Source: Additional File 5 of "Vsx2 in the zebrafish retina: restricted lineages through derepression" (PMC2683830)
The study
The authors use transgenic zebrafish embryos carrying fluorescent reporters and time-lapse imaging to follow retinal progenitor cells in vivo, and ask how Vsx2 relates to the cell types they produce.

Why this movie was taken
To follow two reporters together in the developing retina of a live double transgenic embryo, Tg(ath5:RFP; vsx2:GFP), with no knockdown or other treatment mentioned. Green is cytoplasmic GFP driven by vsx2 regulatory regions; Vsx2 is a homeodomain repressor known from early retinal progenitors. Red is RFP driven by the ath5 promoter (a membrane-targeted Gap-RFP according to the methods); Ath5 is a bHLH factor expressed in some progenitors and needed for retinal ganglion cell fate. Single panel, both channels overlaid; the first frame marks the lens at the bottom with a dashed line. Confocal stacks, normally shown as maximum projections and generally taken every 5–10 min; the exact interval, start age and scale of this movie are not given, and no clock or scale bar is visible in the frames supplied.

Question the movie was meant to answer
How do the green and red signals relate to each other in individual cells over time, and how do the red cells behave?

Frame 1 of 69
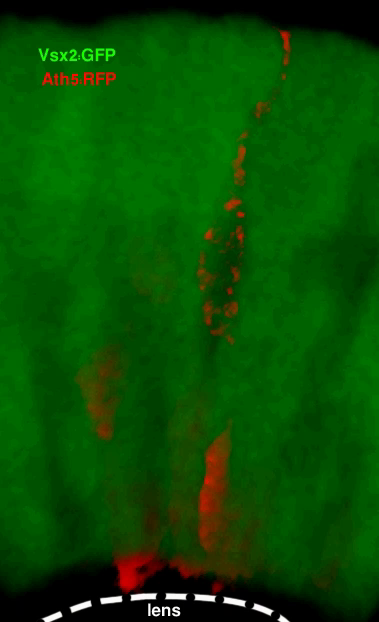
The embryonic zebrafish retina here is a pseudostratified neuroepithelium: each progenitor is a thin cell reaching from the apical surface, away from the lens, to the basal surface beside it. In this tissue generally, nuclei travel between the two surfaces, mitoses occur apically, and ganglion cells, the first neurons born, settle basally. Vsx2 is a repressor of early progenitors, while Ath5 is needed for ganglion cell fate. The two reporters therefore test whether cells turning on ath5 still have an active vsx2 promoter, and what those cells then do. Both fluorescent proteins can outlast transcription, so they record recent history as well as current activity.

At the start, vsx2:GFP fills almost the whole epithelium, as expected of a largely progenitor population, and only a few cells carry ath5:RFP. One has a soma in mid-epithelium outlined by patchy RFP, in keeping with a membrane-targeted reporter, and a thin process reaching the apical surface. Its interior is darker for GFP than its neighbours, suggesting low vsx2 activity. A spindle-shaped RFP cell lies more basally, and strong RFP lines the basal margin by the lens, probably from early ganglion cells or basal processes. Overlap in the fainter RFP cells is inconclusive, since a projection can stack separate cells.

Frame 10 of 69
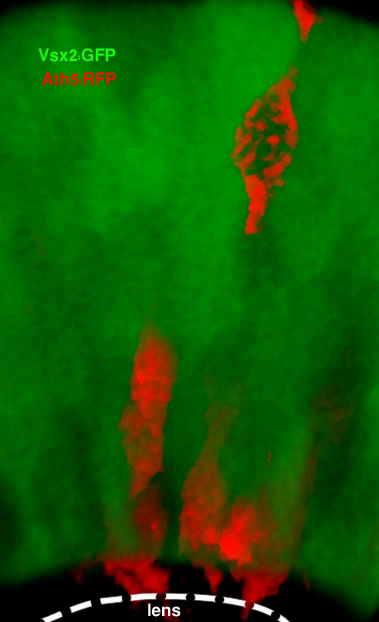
Cells expressing ath5 are moving in opposite directions, which fits different stages of the same program. The patchily labelled cell hardly moves at first, then carries its soma steadily toward the apical surface, staying attached by a shortening process as its membrane RFP strengthens. This is probably interkinetic migration toward an apical division; in zebrafish, ath5 often turns on before a cell's last mitosis, but no division is visible yet. Its interior remains GFP-poor, so low vsx2 reporter appears to precede any division.

Meanwhile a cell barely detectable at the start brightens in mid-epithelium and travels basally, as does a fainter neighbour; they are probably postmitotic cells heading for the ganglion cell layer. The basal spindle cell becomes shorter and broader beside the lens, where RFP cells are accumulating, consistent with settling. Residual GFP over the dimmer cells could be inherited protein or overlying progenitors, so it does not establish that both promoters are active together.

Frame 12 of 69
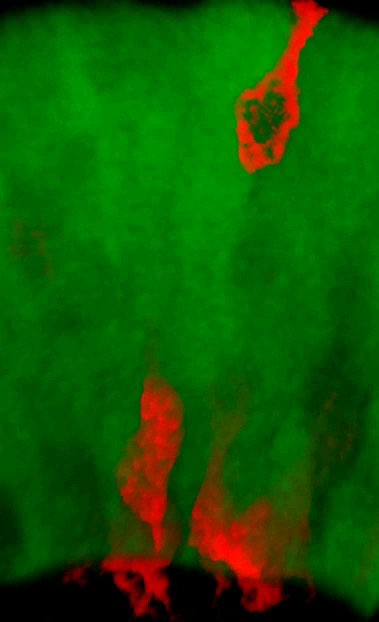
The ath5-expressing cell near the apical surface is drawing in its basal side. Its visible basal tail shortens and then disappears, leaving a blunter soma on a thickened apical stalk, while the soma body shifts only slightly apically. This fits preparation for an apical mitosis, but the cell has not rounded at the surface or divided. Neuroepithelial cells often keep a very thin basal process at this stage, so the lost tail need not mean detachment. RFP now lies mostly around the rim of the soma, with a GFP-poor interior.

The bright descending cell has caught up with its neighbour, and the two now overlap as one two-lobed profile near the lens. A narrow leading process reaches from the lower lobe toward the basal margin, and a faint trailing process runs apically from the upper lobe. This is consistent with two future ganglion cells translocating together, still attached apically, although which process belongs to which cell is uncertain. Cells stay crowded beside the lens.

Faint RFP patches are becoming clearer in mid-epithelium, where GFP is somewhat dim. They are probably cells just switching on ath5, though the signal is still weak.

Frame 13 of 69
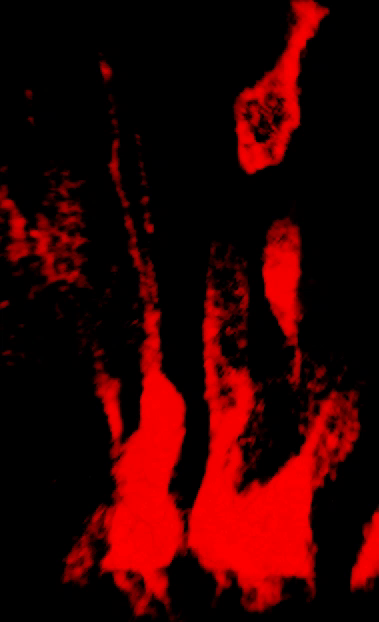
The ath5-expressing cells are shown at the same moment as before, so no movement is expected or seen. The vsx2:GFP signal is absent and RFP is displayed more strongly, so neither the apparent loss of GFP nor the sudden RFP gain can be read as promoter activity.

This view shows that more cells have activated ath5 than the overlay suggested. A spindle-shaped cell with a basal process lies in mid-epithelium, and other cells lie alongside the basal group. Above the two overlapping descending cells, a long, thin apical process can be followed almost to the apical surface, with a second, broken strand beside it. At least one descending cell therefore probably remains tethered apically, strengthening the case for somal translocation of ganglion cell precursors. The apical cell still shows no basal tail, though a finer process could escape detection, and it has not rounded or divided.

I earlier suggested that the faint mid-epithelial cells were just switching on ath5, but GFP-bearing tissue may simply have hidden their RFP, so onset cannot be judged from the overlay.

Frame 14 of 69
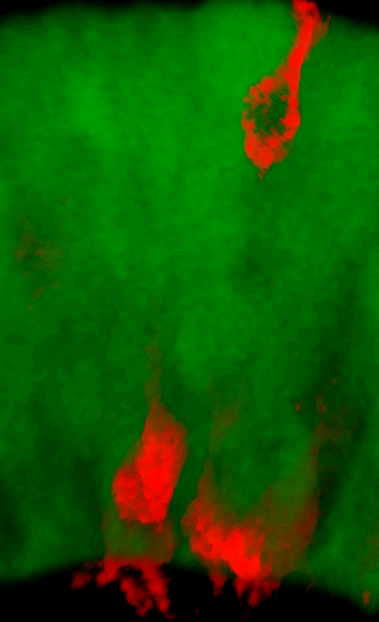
Near the lens, the two descending ath5-expressing cells rearrange over this step. The brighter one draws level with its smaller neighbour, so the stacked profile becomes shorter and broader, and the narrow leading process that pointed at the basal margin is no longer seen. This fits one cell overtaking another on the way to the ganglion cell layer. The apical cell barely moves: it keeps its stalk and GFP-poor interior, has only a small basal point where its tail was, and has not rounded or divided.

The return of vsx2:GFP and the shrinking of the RFP outlines come from the restored overlay, not from promoter activity. The spindle-shaped mid-epithelial cell and the long apical process are now almost invisible, which supports the earlier correction: the overlay hides weakly labelled cells, so an RFP-poor region cannot be assumed free of ath5 expression.

Strong RFP coincides with little visible GFP, while dimmer neighbours show both signals. That would fit vsx2:GFP fading as ath5:RFP accumulates, but overlapping cells and display opacity could produce the same pattern. RFP projections reaching past the GFP-filled epithelium are probably basal endfeet or early ganglion cell processes.

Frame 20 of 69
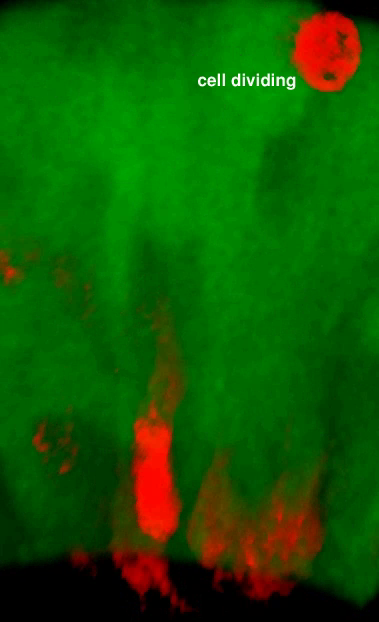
The ath5-expressing cell has entered mitosis at the apical surface, confirming that it was still a progenitor when it turned on ath5 and supporting the earlier migration reading. Its soma rises slowly at first. Within one frame step the stalk is then absorbed and the cell rounds up, and its short basal tail disappears later. In other neuroepithelia, actomyosin drives such pre-mitotic movement and rounding. The authors label it dividing, but no cleavage furrow or pair of daughters is visible yet. RFP now covers the sphere, hiding any GFP inside, so vsx2 activity cannot be judged there.

The probable ganglion cell precursor near the lens becomes narrower and more columnar, with little further descent; it may be meeting the crowded basal layer. A faint RFP profile is now clearer just apical to it, either its trailing process or another cell. Farther along the epithelium, patchy RFP emerges in a GFP-poor area, consistent with another ath5 cell with low vsx2 reporter.

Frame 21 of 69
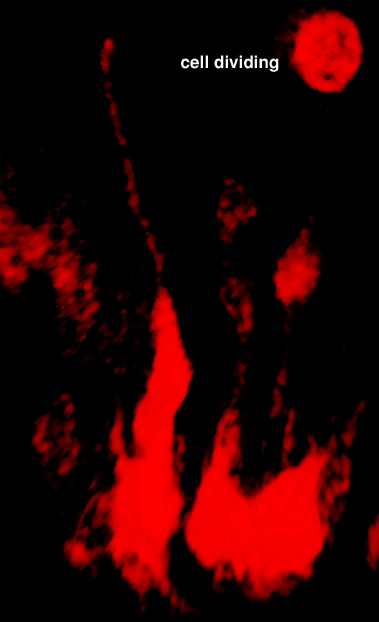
The dividing ath5-expressing cell is shown at the same moment as before, rounded at the apical surface with no furrow or daughters, so this view cannot say how long mitosis lasts. No basal process can be followed from it even in this RFP-only view, although a very fine one could be missed. The missing vsx2:GFP and the broader RFP outlines again come from the display change, not from promoter activity.

The faint profile above the probable ganglion cell precursor now appears as a tapered, soma-wide body ending in a thin, beaded process that nearly reaches the apical surface. This suggests a second, dimmer ath5 cell overlapping the bright one, as expected since two cells descended here together, though a thick trailing process remains possible; the apical tether cannot be assigned securely to the bright cell.

A spindle-shaped cell persists in mid-epithelium with broken RFP traces toward the basal group, and patchy cells lie farther along. Ath5-expressing cells thus span the epithelium, probably at different stages between progenitor and settling neuron.

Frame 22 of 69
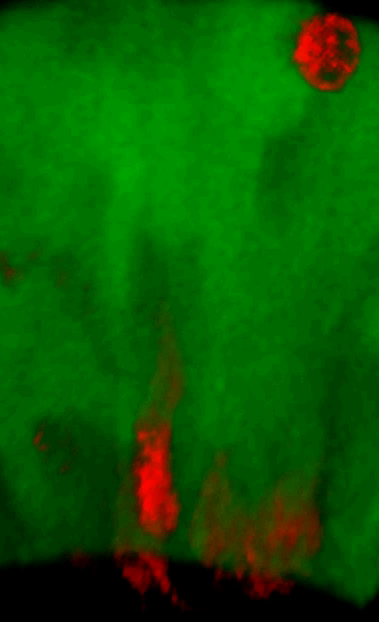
The dividing ath5-expressing cell is held at the same moment, rounded at the apical surface and without a furrow or separate daughters. The overlay is back with RFP shown more weakly, so membrane RFP appears around the rim and in patches. The gaps between them contain little visible vsx2:GFP. This softens my earlier statement that GFP could not be judged here: the cell probably enters division with little vsx2 reporter, although opaque display or thin tissue at the retinal edge could contribute.

Near the lens, RFP drops abruptly between the bright soma and the tapered body apical to it, which favours two overlapping cells, although GFP-bearing tissue in front could also dim one part. The overall weakening of RFP is a display change, not reporter loss.

The patchy RFP cell in the more basal epithelium sits in a GFP-poor area, as expected if vsx2 reporter is low in ath5 cells. Another GFP-poor area below the mitotic cell has no matching RFP cell, however, so reduced vsx2:GFP does not by itself identify ath5 expression.

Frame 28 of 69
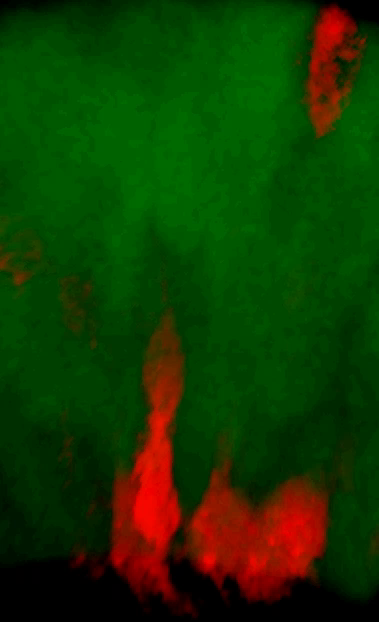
The ath5-expressing progenitor enters mitosis with little vsx2 reporter. With ath5:RFP faded out while the cells hold still, its rounded body remains a GFP-dark hole beside brighter neighbours, so opaque RFP display is no longer the explanation I offered earlier. The bright basal cell also lies in a GFP-poor region, though its outline is less distinct; some GFP remains around the dimmer RFP cells, from either retained protein or overlapping progenitors.

When motion resumes, the round cell has become long and tapers basally in one step. This probably marks mitotic exit and renewed apicobasal elongation, possibly as two overlapping daughters, but no furrow or separate daughters can be resolved.

Near the lens, the bright soma now tapers toward a clearer spindle-shaped body apical to it, supporting two closely aligned cells. More ath5 cells appear in mid-epithelium, but RFP is stronger and GFP weaker almost everywhere, so this cannot be read as new promoter activity.

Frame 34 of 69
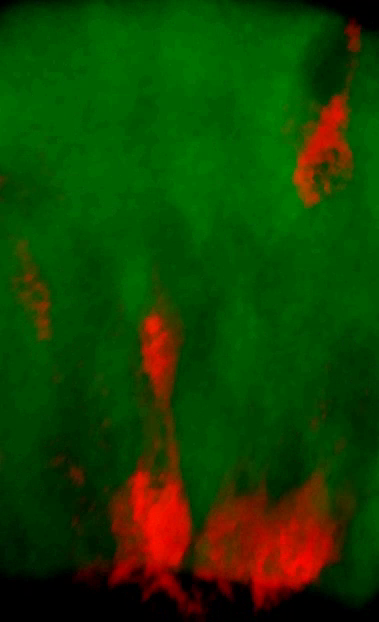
The ath5-expressing cell, or an unresolved daughter pair, is leaving the apical surface after mitosis. Its base briefly forks, then the soma moves basally, fastest mid-interval before slowing. It now trails a thin apical process ending in a small knob. This fits probable ganglion cell precursors migrating while still attached apically. The fork and a later two-lobed soma hint at overlapping daughters, but separate cells still cannot be counted.

A GFP-dark patch stays behind at the apical surface without RFP. My use of the GFP-dark hole as evidence that the mitotic cell had little vsx2 reporter was therefore too firm, because another GFP-poor cell or gap may have contributed.

Near the lens, the bright soma retracts its apical shoulder and rounds into the basal layer while the spindle cell holds position, leaving only thin strands between them. This strongly supports two cells. The spindle cell's RFP brightens in patches, possibly reflecting reporter accumulation. A weakly labelled mid-epithelial cell elongates and shifts basally.

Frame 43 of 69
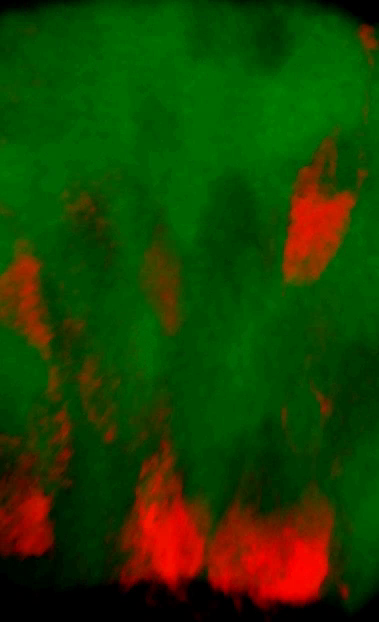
The probable daughters of the apical division keep migrating basally while still tethered apically. The soma descends fairly steadily, and the RFP knob stays at the apical surface, joined to it by a lengthening, beaded process. The soma broadens and now ends in two apical prongs with GFP-bearing tissue between them, strengthening the case for two overlapping daughters, though no boundary is resolved. The GFP-dark patch behind them fills in midway, probably as neighbours reoccupy the space.

The spindle cell shifts apically, then stops, while its RFP fades within a few frames. That is fast for a stable protein, so GFP-bearing tissue probably hides it; my suggestion that its earlier brightening reflected reporter accumulation is therefore doubtful. The basal cell beneath tapers apically again, so its rounding was not final.

More ath5 cells become visible, including a basal cluster entering from the side. One thin RFP outline surrounds moderate GFP, as expected if vsx2 reporter persists early in ath5 expression, but overlap could look the same.

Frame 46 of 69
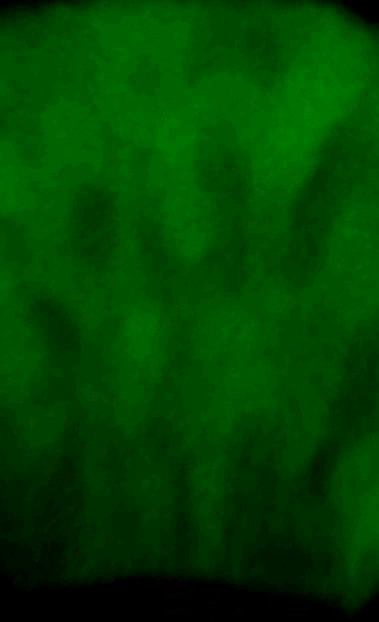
Cells carrying ath5:RFP mostly have reduced vsx2 reporter, even where the RFP is weak. With the overlay reduced to vsx2:GFP, the descending soma of the probable daughters and the faint patchy cell in mid-epithelium each match a GFP-dim shape with about a fifth less signal than nearby tissue. The cell on the far side also meets a dark area, and a brighter GFP column runs between the two basal RFP groups. The mid-epithelial spindle cell is dimmed only by about a tenth, so retained GFP or overlapping progenitors remain possible. A projection adds GFP from cells in front and behind, so the true loss in each cell could be greater. A GFP-dark patch beside the descending cell had no RFP, so low vsx2 reporter still does not identify ath5 cells alone.

Just before RFP is removed, the probable daughters narrow and move a little farther basally, still tethered to the apical knob. This fits continued translocation, or closer alignment of two overlapping somata.

The thin RFP outline around moderate GFP broke into beaded traces within one step, so it was probably processes bordering a progenitor rather than an early double-positive cell.

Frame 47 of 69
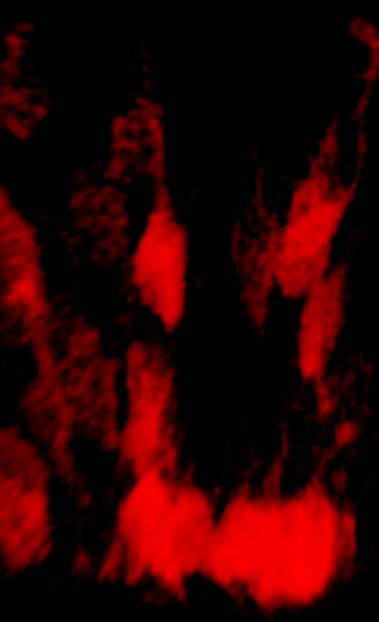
The ath5-expressing cells are shown at the same moment as before, without movement or fate change; only the displayed reporter has switched, from vsx2:GFP to ath5:RFP.

The probable daughters now appear as a broad soma with two apical extensions, one reaching the apical knob and the other ending sooner. A spindle, partly separated by a narrow cleft, lies just basal to this soma and continues into a beaded basal process. It is more probably an unrelated ath5 cell than a daughter, because both earlier RFP-only views, including one before the division, already showed a spindle with a basal process on this side of mid-epithelium. Its continuity between those views cannot be traced, so staggered daughters are not excluded. The soma matches the earlier GFP-dark shape better than the spindle does.

A faint, patchy ath5 cell beside them partly overlaps the GFP-dark patch that I said had no RFP, so that patch is weaker evidence for a GFP-poor cell without ath5.

Beside the lens, RFP somata form two crowded groups that nearly merge, with fine processes pointing apically. This is consistent with a ganglion cell layer assembling around the remaining GFP-bearing progenitor processes.

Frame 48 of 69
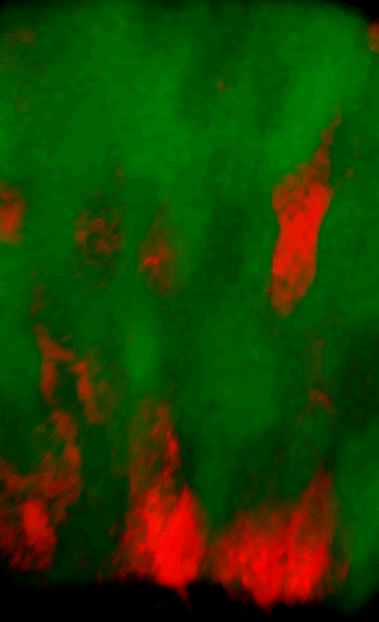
The probable daughters lengthen along the apicobasal axis. Compared with the last two-reporter view, their main soma is narrower, tapers farther toward the apical surface, and has a base slightly nearer the lens, while surrounding tissue has not drifted. This is more stretching than whole-cell descent; squeezing between neighbours, or two overlapping cells sliding apart, could produce it. The apical tether can barely be followed, yet it need not have retracted. The return of vsx2:GFP and the shrinking RFP outlines elsewhere come from the restored overlay.

The spindle just basal to this soma is almost lost beneath GFP, while the soma stays bright. It is therefore probably deeper or carries less RFP, which further weakens the case for it being a daughter without excluding it. The other mid-epithelial spindle cell, bright in the RFP-only view, again shrinks to faint patches, strengthening the case that its earlier fading was masking, not reporter loss.

Beside the lens, a dim GFP-bearing wedge tapers between the two RFP groups, consistent with progenitor processes reaching the basal surface between probable young ganglion cells.

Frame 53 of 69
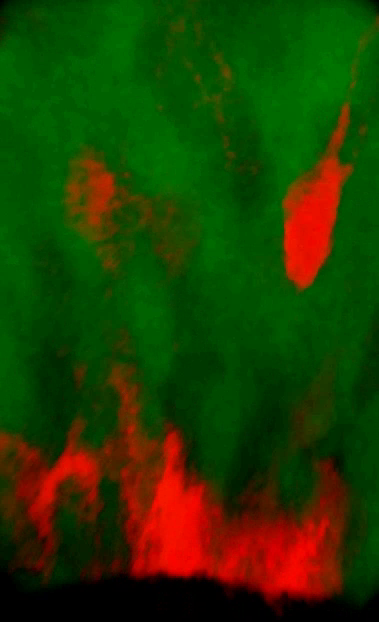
The basal layer beside the lens fills in as weakly labelled ath5 cells settle: a bright-topped profile first holds, then drops quickly toward the lens and arches over a GFP-dim space, probably a GFP-poor soma or a neighbour. RFP spreads between the two basal groups, narrowing the GFP-bearing wedge, as expected if progenitor processes are being crowded aside, though overlap could contribute.

The probable daughters make no lasting descent; their soma wavers, shifts slightly apically and becomes compact, so the slight descent I suggested last time was not sustained. Two apical processes, one thick and one beaded, support two daughters.

The patchy mid-epithelial cell moves apically as its RFP strengthens, resembling the first progenitor's approach to division, but it has not rounded. Paired beaded RFP lines appear near the apical surface and lengthen basally along a GFP-poor column, probably outlining another ath5 cell or its apical process; new expression and movement into view remain indistinguishable.

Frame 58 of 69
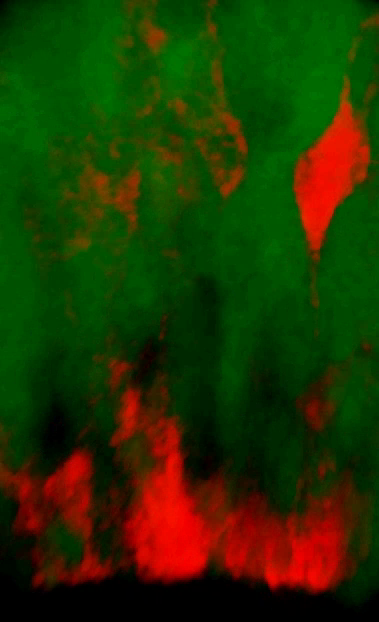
The probable daughters of the apical division reverse their basal migration. Their soma holds at first, then lengthens basally and moves back toward the apical surface over the last two steps, leaving a thin beaded basal process behind. The apical processes shorten and partly merge with the widening soma. Nearby basal cells do not shift likewise, so tissue drift is unlikely. Prompt ganglion cell settling is therefore less certain: in other work, ath5 lineages also yield photoreceptors, whose precursors can move basally and return. Crowding or another apical division remains possible.

The paired beaded lines resolve into an RFP-outlined soma descending from the apical side with a trailing process. Moderate GFP lies inside, perhaps inherited, perhaps overlap. The patchy cell's apical shift was not sustained, weakening the comparison with a pre-mitotic cell.

The arch beside the lens encloses a clearer GFP island, so my GFP-poor soma suggestion was doubtful. GFP-dark areas deepen above the basal groups, consistent with more vsx2-low cells there.

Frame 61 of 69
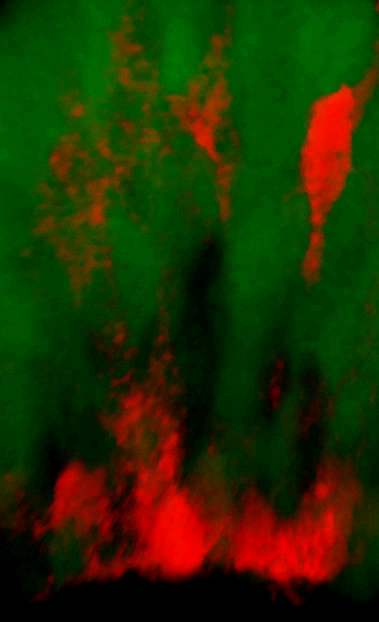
The probable daughters stay on the apical side rather than resuming their descent. Their soma edges slowly toward the apical surface and narrows into a column, while its thin basal strand is replaced by a shorter, thicker one with a swelling, perhaps cytoplasm left in a retracting process. It has not rounded, so another division is unsupported, and prompt ganglion cell settling looks less likely still.

The RFP-outlined soma, previously descending, also shifts apically and pushes out a tapered basal process. This reversal means its descent was not steady translocation; crowding, nuclear shuffling or a second cell in the projection could explain it. RFP outlines nearby rearrange around GFP-bearing interiors, probably several overlapping ath5 cells.

Above the basal groups, GFP-dark columns lengthen and deepen. Two spindle-shaped ones contain thin RFP traces, consistent with vsx2-low ath5 cells, but the largest has little RFP, so it may hold vsx2-low cells without detectable ath5 reporter. Beside the lens, strong RFP somata persist, although the arms above the central group become patchier.

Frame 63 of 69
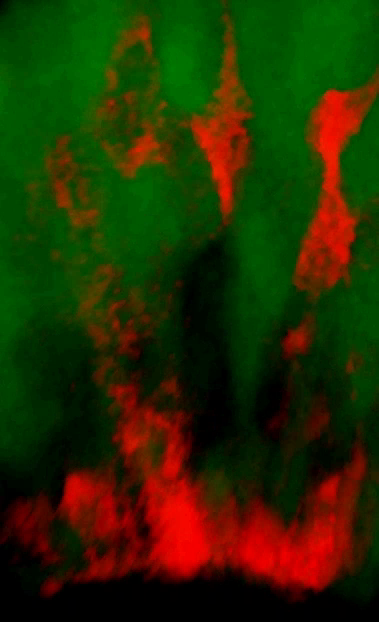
The probable daughters of the apical division now appear to separate along the apicobasal axis. Their shared soma first broadens and its basal half grows patchier; within the next step it resolves into a compact apical body and a mottled basal body joined by a narrow RFP neck. The apical body keeps its apical process while the other lies more basally, which is the strongest evidence so far for two overlapping sisters. The neck could be their processes running together, although one cell squeezing its contents basally, or an unrelated cell, is not excluded. The swollen strand I read as a retracting process was therefore more probably the leading part of the basal cell. If they are sisters, they may be taking different fates, but neither has reached a final layer.

The neighbouring ath5 cell becomes a clearer spindle with both processes, without net descent. Farther along, RFP gathers into rings around moderate GFP, consistent with ath5 membranes enclosing inherited GFP or bordering progenitors.

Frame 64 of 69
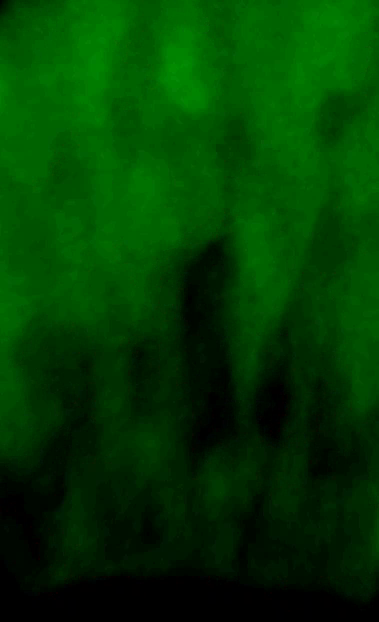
Most ath5-expressing cells here carry reduced vsx2 reporter, but to different degrees. With only vsx2:GFP displayed, the cells themselves do not measurably move, and the missing RFP is a display change. The apical body of the probable sister pair matches a compact GFP-dim patch, and the basal body lies along a separate, softer dim wedge, with more GFP-bearing tissue at the level of the neck. That supports two vsx2-low somata, though it cannot establish sisterhood. The neighbouring spindle and the ringed cells show only slight dimming, so inherited GFP or overlapping progenitors remain possible.

Beside the lens, GFP is low throughout the ath5 layer but not absent, as expected if young ganglion cells have lost vsx2 activity while progenitor endfeet or residual protein persist. The darkest columns, just apical to this layer, had little RFP, so vsx2 reporter loss and ath5 reporter level do not simply mirror each other; those columns could hold other vsx2-low cells or gaps.

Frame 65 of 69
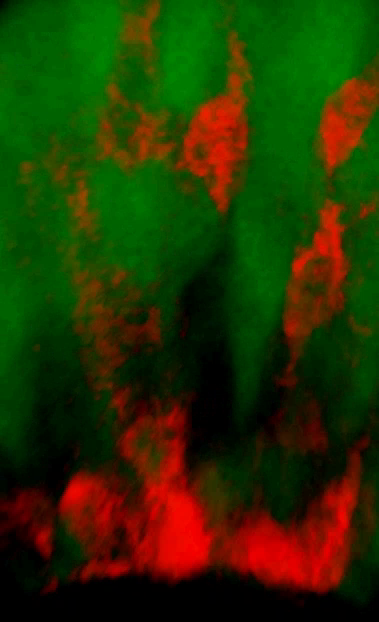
The ath5-expressing cells now show both reporters again, and the return of RFP is a display change. The probable sisters look more fully separated. The apical body tapers to a basal point, and only a faint RFP trace crosses GFP-bearing tissue to the lower body, which has a GFP-dim interior, its own apical process and a beaded basal process. This favours two cells over one squeezing its contents basally, although GFP-bearing tissue could hide a thin bridge, and their kinship remains unproven. Neither has rounded.

The neighbouring spindle keeps its apical process and tapers basally just above the largest GFP-dark column. That column remains almost free of RFP, strengthening the case for vsx2-low cells without detectable ath5 reporter, or a gap. In other work, several retinal lineages lose Vsx2, not only ath5 cells.

Between the basal RFP groups, a small GFP-bearing patch coincides with weak RFP. It could be a young ath5 cell retaining inherited GFP, or overlapping progenitor processes.

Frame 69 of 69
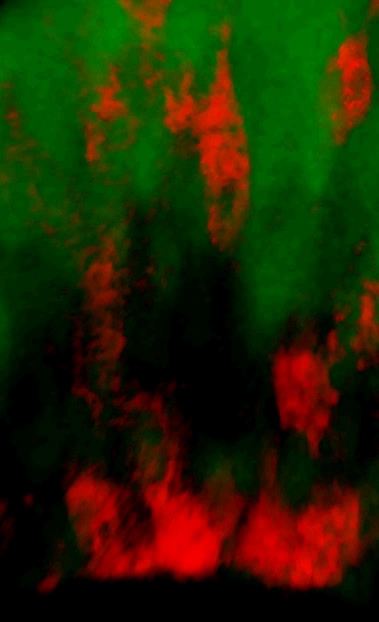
The probable sisters of the apical division diverge. The lower cell descends every step, draws in its long apical taper and becomes a compact soma just above the ganglion cell layer, with a short basal process. The upper cell edges apically and stays there, its RFP breaking into a ring. My doubt about prompt ganglion cell settling therefore no longer holds for the lower cell, although it has not yet joined the layer. The upper one may become another cell type: in zebrafish, apical divisions can yield one ganglion or amacrine cell and one precursor committed to cone, horizontal or bipolar fate (PMC5767219). Neither fate nor kinship is proven here.

The neighbouring spindle lengthens basally without its soma clearly descending. The GFP-bearing tongue beside it withdraws apically, so GFP-dark columns merge into a broad, largely RFP-free zone, probably as progenitor somata shift apically and vsx2-low cells or gaps remain. Weak RFP partly fills the cleft between the basal groups, then the cleft reopens, so the two groups have not merged.

Overall, strong ath5:RFP accompanies low vsx2:GFP, but low GFP alone does not identify ath5 cells.

